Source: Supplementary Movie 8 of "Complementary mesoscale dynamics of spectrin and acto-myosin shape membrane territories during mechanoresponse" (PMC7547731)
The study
The authors image spectrin, a protein of the membrane skeleton, together with actin, plasma membrane or endocytic markers in cultured mouse embryonic fibroblasts, and test how it behaves when cells spread, contract, or are stretched, compressed or osmotically shocked.

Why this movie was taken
It belongs to the part on clathrin-mediated endocytosis. A live fibroblast expresses GFP-βII-spectrin (green) and mCherry-AP2σ (magenta), an adapter marking clathrin pits. It is filmed by TIRF microscopy, which shows only a thin layer next to the glass, while the medium is switched between isotonic and diluted (hypotonic) Ringer's solution; the switch times are not given for this movie. Left: merge, with boxes labelled HIGH and LOW for spectrin density. Top right: each channel in grey. Bottom right: the two boxes enlarged, each as spectrin, AP2σ and merge. Printed clock 0 to 740 s; scale bar 20 µm.

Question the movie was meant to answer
Do the spectrin and AP2 signals change in intensity, pattern or position during osmotic changes, and do the high- and low-spectrin zones differ?

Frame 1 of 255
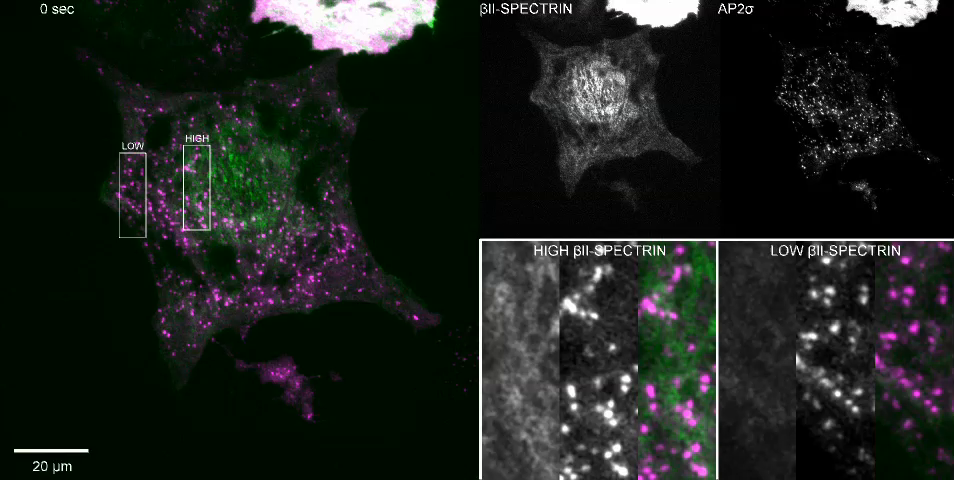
The fibroblast's ventral membrane rests on two systems that share the same thin cortex. βII-spectrin pairs with α-spectrin into long flexible tetramers that link short actin filaments and attach to the membrane, forming an elastic skeleton. AP2 binds PIP2 and cargo at the inner leaflet and recruits clathrin, so each AP2σ spot probably marks a pit or a small cluster of pits; in other cells most pits form and leave within a minute or two. Diluted Ringer's will drive water in, swell the cell and usually raise membrane tension, which opposes membrane bending. The experiment asks whether the skeleton reorganises under that load, and whether pits respond differently where spectrin is dense.

At 0 s, presumably still in isotonic medium, the cell is well spread, with concave edges drawn between pointed, probably adherent corners, a sign of contractile tension. Spectrin is concentrated in the cell centre as a streaky mesh and thins toward the periphery. AP2 spots populate both boxed zones, so low spectrin does not mean few pits, and they look sparser over the densest central mesh. In the HIGH zone many spots seem to sit in weaker parts of the mesh, hinting at exclusion, though one frame cannot establish it.

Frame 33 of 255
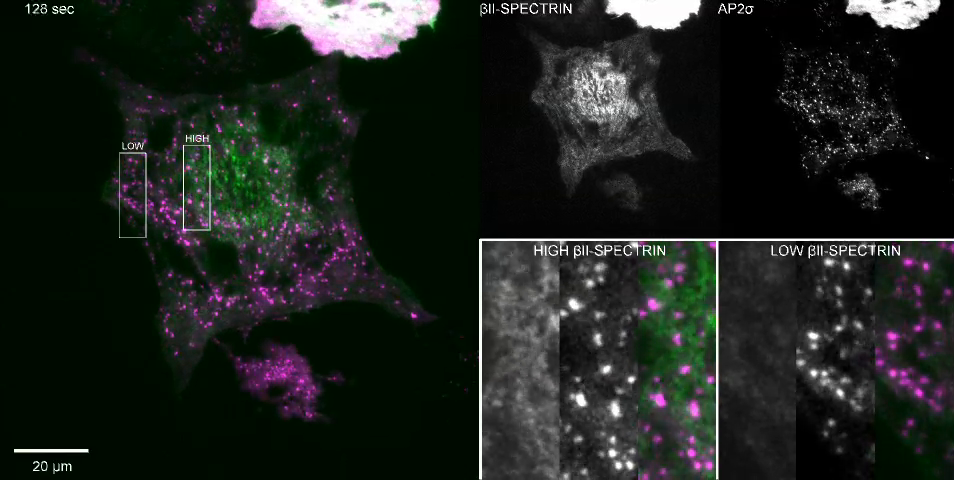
The clathrin machinery keeps turning over beneath a largely stable spectrin skeleton. In the HIGH zone, the chain of AP2 spots near the top breaks up within the first 40 s or so, leaving a few bright spots, and small faint ones appear later in the middle, probably new pits assembling. Several large spots lower down stay recognisable for over a minute, so they may be longer-lived clathrin plaques or sites where pits form repeatedly. The LOW zone also remodels, but its diagonal band of spots persists, so the zones show no clear difference yet.

Spectrin's fine mesh rearranges locally while its central enrichment and the cell's outline hold. With no abrupt change in either marker, nothing here identifies a hypotonic switch; this looks like baseline behaviour.

Below the cell, a separate AP2-rich patch, probably part of a neighbour, steadily enlarges and gains faint spectrin signal. More of its membrane is coming within TIRF range, by spreading or settling onto the glass.

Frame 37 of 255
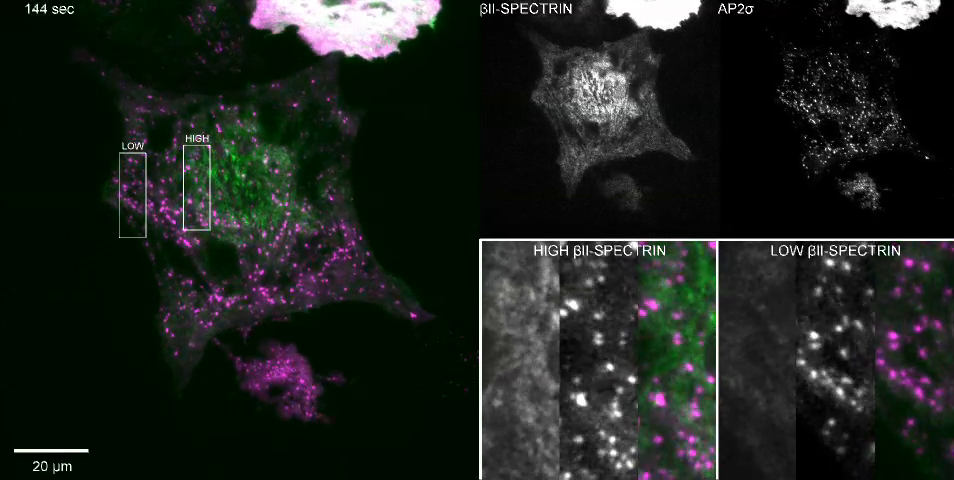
Clathrin sites keep remodelling one by one in the HIGH zone, and one of the large, longer-lived spots now shows what it may be made of. Between 128 and 132 s the large AP2 spot at the lower right breaks into a short chain of smaller ones, which lasts to 144 s. A mid-zone spot likewise resolves into a close pair. This favours clusters of neighbouring pits, some losing AP2 before others, perhaps as they bud and uncoat, although a plaque fragmenting would look similar. The large spot beside it stays whole, so it may be a more stable structure.

In the group near the top of the zone, the uppermost spot fades to about half by 144 s, consistent with AP2 leaving it. A brighter spot below it almost vanishes at 136 s but is back at 140 s, too brief a dip to count as a pit leaving. LOW-zone spots change only slightly and keep their diagonal band.

βII-spectrin's mesh and the cell outline hold, with no visible gap opening where AP2 is lost. Such local, unsynchronised changes still give no sign of an osmotic response.

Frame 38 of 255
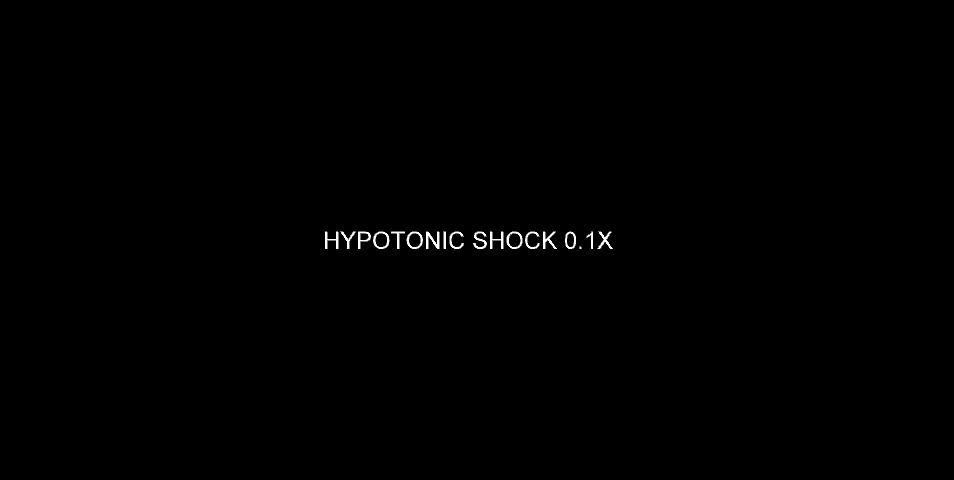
The fibroblast is about to face a severe osmotic load: the title card announces 0.1X medium, presumably Ringer's diluted tenfold. No cell is visible here, so no response can be read yet. The card does support the earlier reading that everything up to 144 s was isotonic baseline, making the scattered AP2 turnover and steady spectrin mesh the reference for what follows.

With so few solutes outside, water should enter within seconds to minutes. In other cells, swelling first uses up membrane folds and caveolae, then raises tension, and volume recovery begins as ions leave through swelling-activated channels. High tension makes pits harder to bend and often makes them depend more on actin, so AP2 spots may persist, stall or fail to form. Spectrin tetramers could extend, thinning the mesh, or detach locally. A simultaneous change of both markers could instead mean that the ventral membrane has moved relative to the glass.

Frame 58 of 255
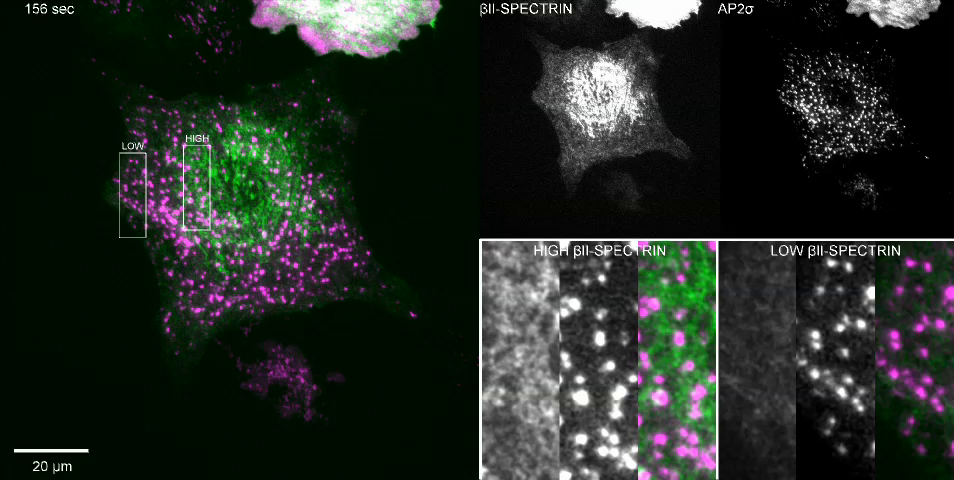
The fibroblast has answered the dilution during the 12 s hidden by the card: the middle of its ventral cortex becomes brighter in both markers while its edges fade. From 144 to 156 s, βII-spectrin signal rises by about 60% in the central mesh and AP2σ by about 30%. The dark gaps that lay beside the mesh in isotonic medium fill in, with mesh and AP2 spots now visible across them. Both signals rise within roughly 28 µm of the cell centre and fall beyond about 33 µm; the lower corners keep about half their spectrin and only a quarter of their AP2. The AP2-rich patch below the cell loses about half of both signals.

Two different proteins gaining together in the centre and losing together at the margin, with no lateral shift of the cell, fit a change in membrane height better than recruitment. Swelling probably presses the central membrane and its gaps against the glass while the margins lift slightly. Diluted cytosol could add to the loss at the edges. A focus or lamp change alone should not act in opposite directions.

Individual AP2 sites carry over, including the large HIGH-zone spot and the LOW zone's diagonal band. Spectrin gains about two-thirds in the HIGH box and one-third in the LOW box, perhaps only because HIGH lies nearer the centre. Most HIGH-zone spots still lie in weaker spectrin, but the large one partly overlaps bright puncta.

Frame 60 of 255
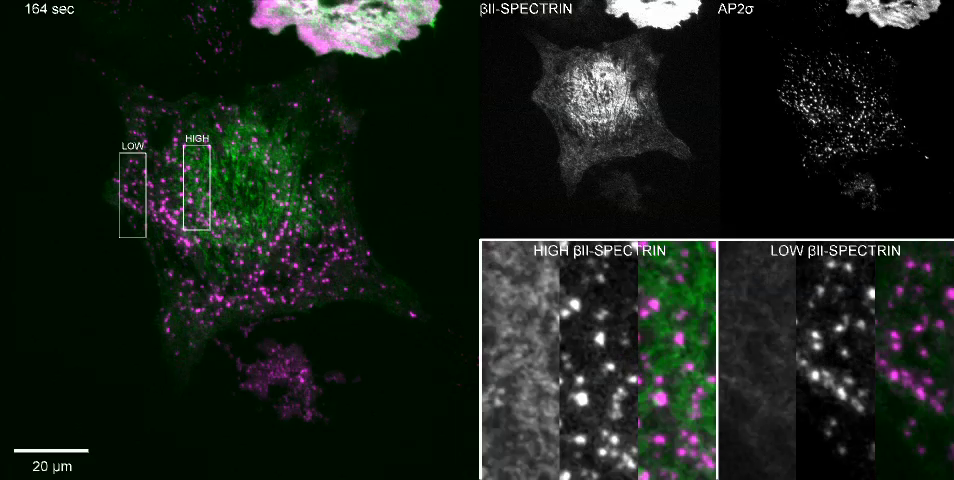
The central cortex now gives back the signal it gained on dilution. Between 156 and 164 s βII-spectrin in the central mesh falls almost to its isotonic level, losing about half of the excess every 4 to 5 s. AP2σ falls with it and by 164 s lies below its isotonic level in both zones. In the HIGH zone the large AP2 spot persists, while the chain beside it thins into small, faint pieces. In proportion the LOW zone loses about as much of both markers as the HIGH zone, and its diagonal band remains.

The gaps beside the central mesh are only beginning to darken again. Over the same seconds the faded lower corners and the AP2-rich patch below the cell recover slightly, so bleaching or a general dimming cannot explain the fall. The simplest reading is that the membrane pressed onto the glass by early swelling is relaxing, perhaps as pressure evens out or the cell body rises. AP2 drops further than spectrin partly because the diffuse AP2 haze between spots thins, which could reflect diluted cytosol or AP2 leaving the membrane; the movie cannot separate these. The spots keep their positions and the outline stays concave and pointed, so adhesion at the corners appears to hold.

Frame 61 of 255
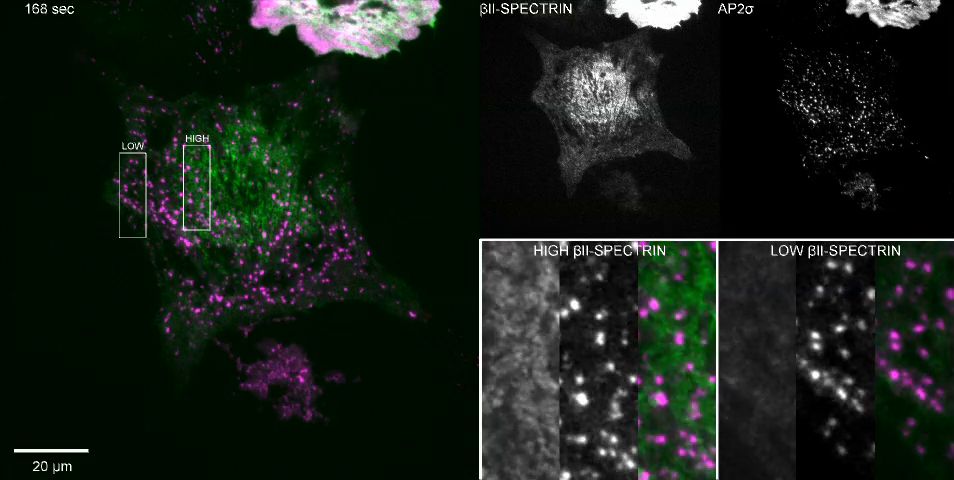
The fibroblast's cortex keeps relaxing from its early brightening, more slowly now, and the two markers still move together. Over these 4 s both βII-spectrin and AP2σ drop by about an eighth in the HIGH zone and by only some 5 to 7% in the LOW zone. That brings spectrin back to about its isotonic level in the HIGH zone, whereas AP2 ends roughly 30% below its own. The bright spectrin puncta that partly overlapped the large AP2 spot fade. That AP2 spot stays bright, as do most of its neighbours, while the nearby chain merges into a faint smear.

The gaps beside the central mesh darken further, and the AP2-rich patch below the cell brightens slightly. Opposite trends in the two places fit the central membrane easing off the glass as the margins settle back. Since much of the AP2 deficit lies in the haze between spots, it need not mean that pits have been lost. Persistent pits are no proof of stalling over such a short interval. LOW-zone AP2 spots hold their diagonal band, and the cell's concave edges and corners stay put, so its adhesions probably still resist swelling.

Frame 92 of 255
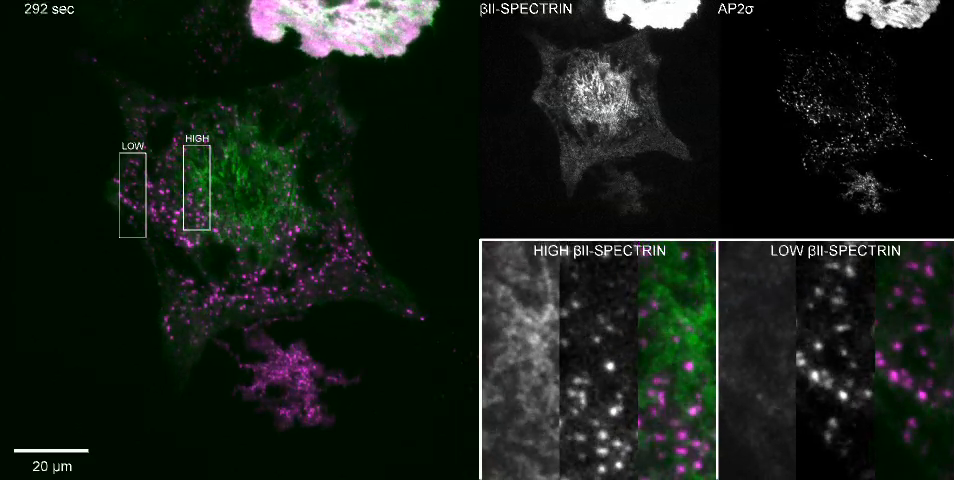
The fibroblast's spectrin skeleton reorganises over these two minutes of hypotonic load. In the HIGH zone, βII-spectrin gathers into brighter, thicker strands with darker gaps between them, starting around 220 s and clearest after 250 s. The zone's average spectrin signal changes little meanwhile, so this is redistribution more than gain or loss, perhaps as the actin beneath the tetramers rearranges.

Clathrin sites are not frozen. The large AP2 spot I thought might be a stable structure elongates and splits by 208 s, and a bright spot higher up fades after 252 s. AP2 thins out where the strands thicken, while spots persist in the spectrin-poor lower part and in the LOW zone's diagonal band. That suggests a zone difference, though uneven lifting or bleaching could contribute. AP2 haze between the spots stays at about half its isotonic level.

The dark gaps beside the central mesh, filled at the start of the dilution, reopen by about 180 s to roughly their isotonic extent. The corners hold but remain dimmer than in isotonic medium. The AP2-rich patch below brightens steadily back to its isotonic level and extends branched processes across the glass.

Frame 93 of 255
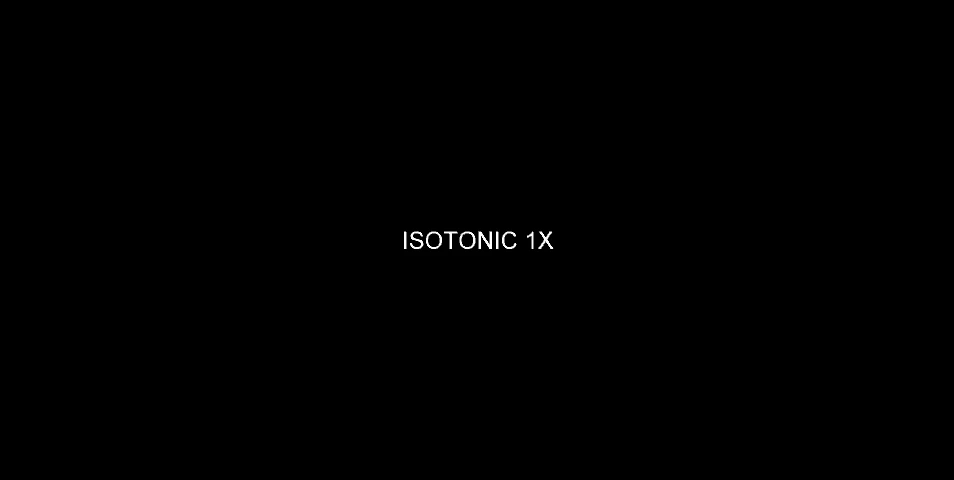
The fibroblast is about to have its osmotic load removed: the title card announces a return to 1X medium. No cell is visible here, so no recovery can be read yet. The card marks the changes between 156 and 292 s as the hypotonic phase, which began with a brief central brightening and ended with thick βII-spectrin strands, gaps beside the central mesh and AP2 spots still present in both zones.

Restored solutes should draw water out and lower membrane tension. If the cell shed ions during the roughly two minutes of dilution, normal medium will act as mildly hypertonic and shrink it below its starting volume. In other fibroblasts, water expelled on return to isotonic medium is trapped against the glass and dents the ventral membrane into domes, mostly in the central region, which the cell clears within about three minutes (PMC4490354). Here such pockets should appear as larger gaps lacking both markers. If membrane height drove the first response, the reverse step should dim the centre and brighten the edges in both markers; spectrin changing alone would favour true skeletal remodelling.

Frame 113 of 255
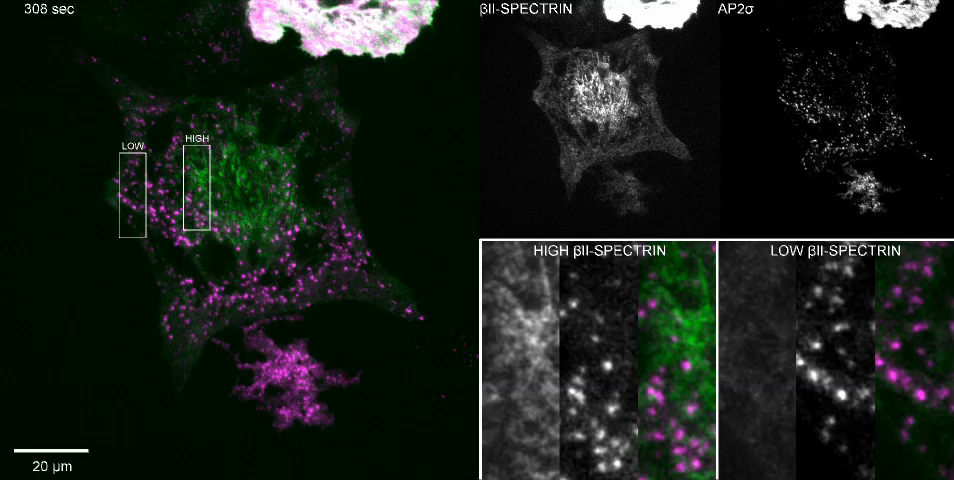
The fibroblast responds to normal medium with a weaker mirror image of its response to dilution: the centre dims a little and the edges brighten. Between 292 and 308 s βII-spectrin in the central mesh drops by about a tenth. AP2σ meanwhile rises by 30 to 45% at the lower corners and by about a third in the patch below the cell. The dark gaps around the central mesh enlarge. This fits margins settling back onto the glass while water leaving the cell lifts membrane beside the mesh, as happens in other fibroblasts (PMC4490354), although no fluid marker shows water here.

The skeleton itself has not reverted: spectrin keeps its dense, streaky mesh. In the upper HIGH zone, its strands border an oval gap that holds almost no AP2 either. Loss of both markers there fits membrane held off the glass better than a simple hole in the skeleton, which should leave room for pits. AP2 spots stay sparse over the thick mesh and crowd the spectrin-poor lower part, while the LOW zone keeps its diagonal band, so the difference between zones outlasts the switch so far. The pointed corners and the branched AP2-rich patch also persist.

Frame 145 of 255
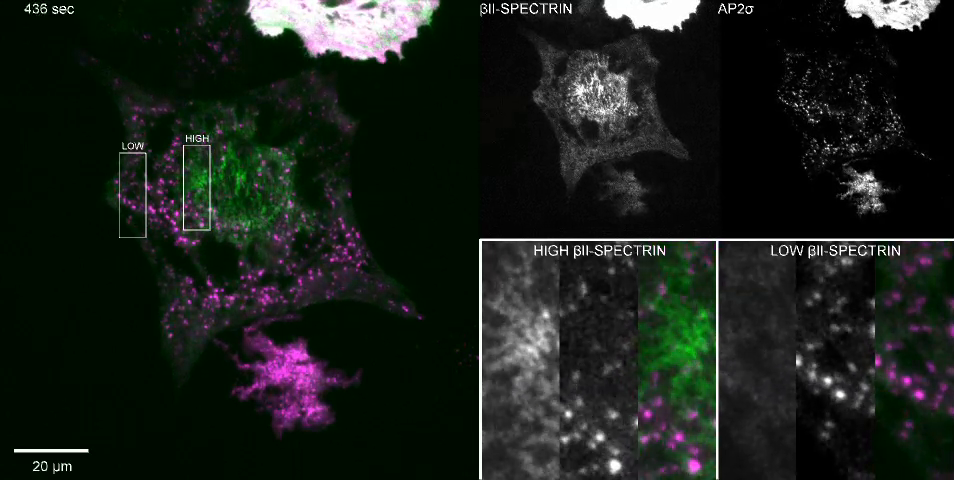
The fibroblast's spectrin skeleton keeps remodelling after the return to normal medium, but does not simply go back to its baseline mesh. In the HIGH zone, the oval gap fills in gradually between 308 and about 372 s and the straight strands beside it fade. βII-spectrin meanwhile gathers just below into a dense focus with short strands radiating outward, which persists to 436 s. Membrane settling onto the glass could explain the gap closing, and a few faint AP2 spots now appear near it. The radiating pattern, however, suggests real rearrangement, perhaps actomyosin pulling slack cortex inward as tension falls; actin is not imaged, so this is a guess.

AP2 stays sparse over the focus and pits keep turning over beneath it: a bright spot at its lower edge lasts to 416 s and is gone by 436 s. LOW-zone spots change individually within their diagonal band, with no endocytic surge evident. The larger dark gaps around the central mesh behave differently from the oval one: they widen further until about 320 to 360 s and then stay open. In other fibroblasts comparable water-filled domes are cleared within about three minutes (PMC4490354), so these are either slower or not only trapped water. The AP2-rich patch below gains spectrin signal and fills in.

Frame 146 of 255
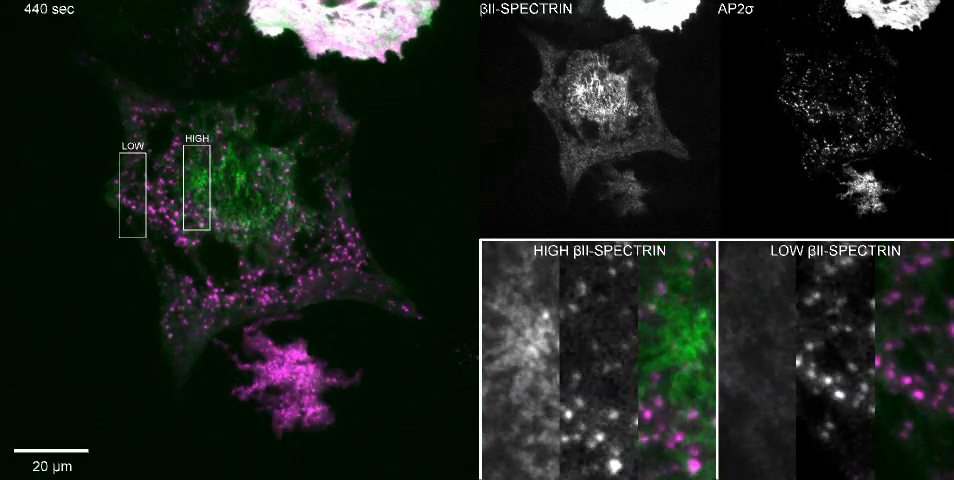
The fibroblast's cortex did not visibly change over these 4 s. In the HIGH zone, βII-spectrin keeps its dense focus and radiating strands. The AP2 spots below it, and those in the LOW zone's diagonal band, hold their positions, with only flicker-level differences among the faintest ones.

This steadiness fits a skeleton that, since the return to normal medium, has been remodelling over tens of seconds, probably at the pace of actin and crosslinker turnover. By contrast, the central brightening just after the first dilution faded substantially in both markers with each 4 s step, too fast for such remodelling and more like a movement of the membrane relative to the glass. The clathrin sites' persistence says little about stalling, since pits commonly last tens of seconds or longer in other cells. A few weak AP2 spots still lie around the spectrin focus, so dense spectrin goes with fewer pits here but does not exclude them entirely.

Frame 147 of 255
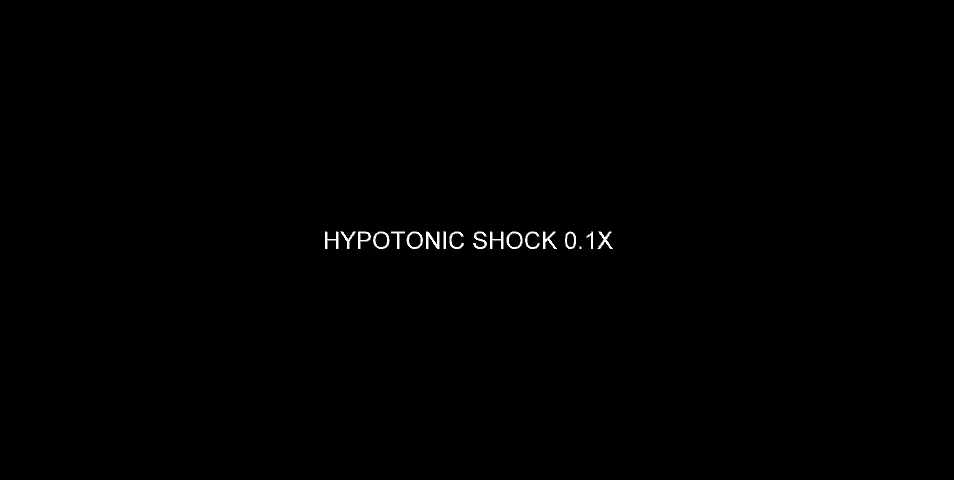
The fibroblast is about to be swollen a second time: the title card announces another switch to 0.1X medium after roughly two and a half minutes of recovery. No cell is visible here, so no response can be read yet.

The repeat tests the earlier interpretation. If βII-spectrin and AP2σ again brighten together in the centre while the edges fade, and the gaps beside the mesh close, a chance focus drift becomes very unlikely as the cause. An effect of the medium exchange on the optics would also repeat, but should not spare or reverse with distance from the cell centre.

The cortex starts from a different state, with spectrin gathered into a dense focus with radiating strands, AP2 sparse over it, and wide gaps open around the central mesh. In other fibroblasts, reapplied hypotonic medium collapses water-filled domes at once (PMC4490354), so prompt closing of these gaps would support that identity. If the cell lost ions during the first dilution and has not regained them, it should swell less this time. Loosening of the focus under load would suggest that its condensation depends on low tension.

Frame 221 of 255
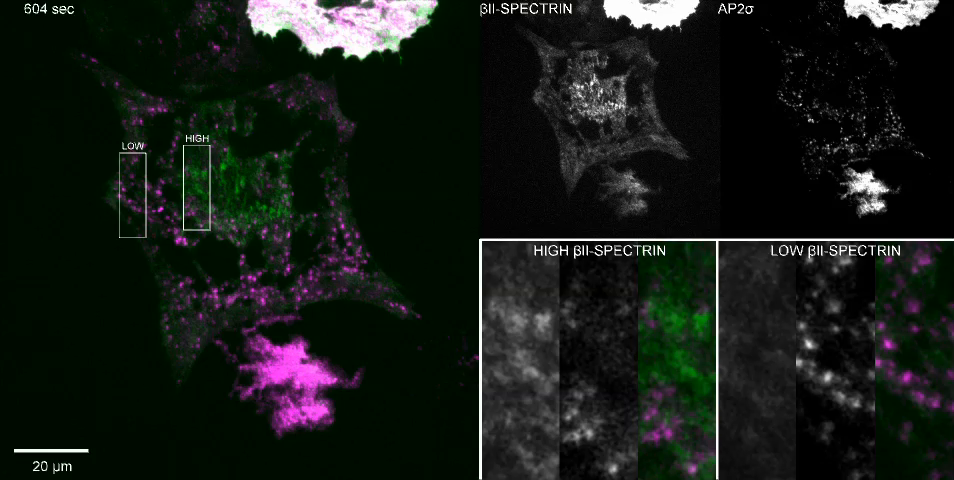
The second dilution repeats the first response closely, which makes a chance focus drift very unlikely. At 456 s, 16 s after the last isotonic view, central βII-spectrin is about 60% brighter and AP2σ about 20% brighter, and the lower corners lose AP2 almost completely. The AP2-rich patch below falls to a third of its signal. The gaps around the mesh fill with cortex carrying both markers, most completely below it, as expected if water-filled pockets collapse (PMC4490354).

The brightening again fades within about 12 s, but this time both markers fall well below their isotonic level, by roughly a quarter for spectrin and two-thirds for AP2 in the centre at 488 s. The gaps are open again by then. Movement of the membrane off the glass, diluted cytosol and bleaching could all contribute. The HIGH zone's radiating focus survives the first minute or so and then loosens, between about 530 and 588 s, into cloudy clumps. Tension may have loosened it, though the delay also allows ordinary remodelling. AP2 spots in the upper half of the zone drop from about twelve to six or seven, while the LOW zone keeps its diagonal band.

Back in normal medium at 604 s, the response reverses: the centre dims by about a fifth, corners and patch brighten, and the gaps widen until they nearly surround the mesh, crossed by narrow bridges that still carry AP2. The pointed corners hold, so adhesion there survived both shocks.

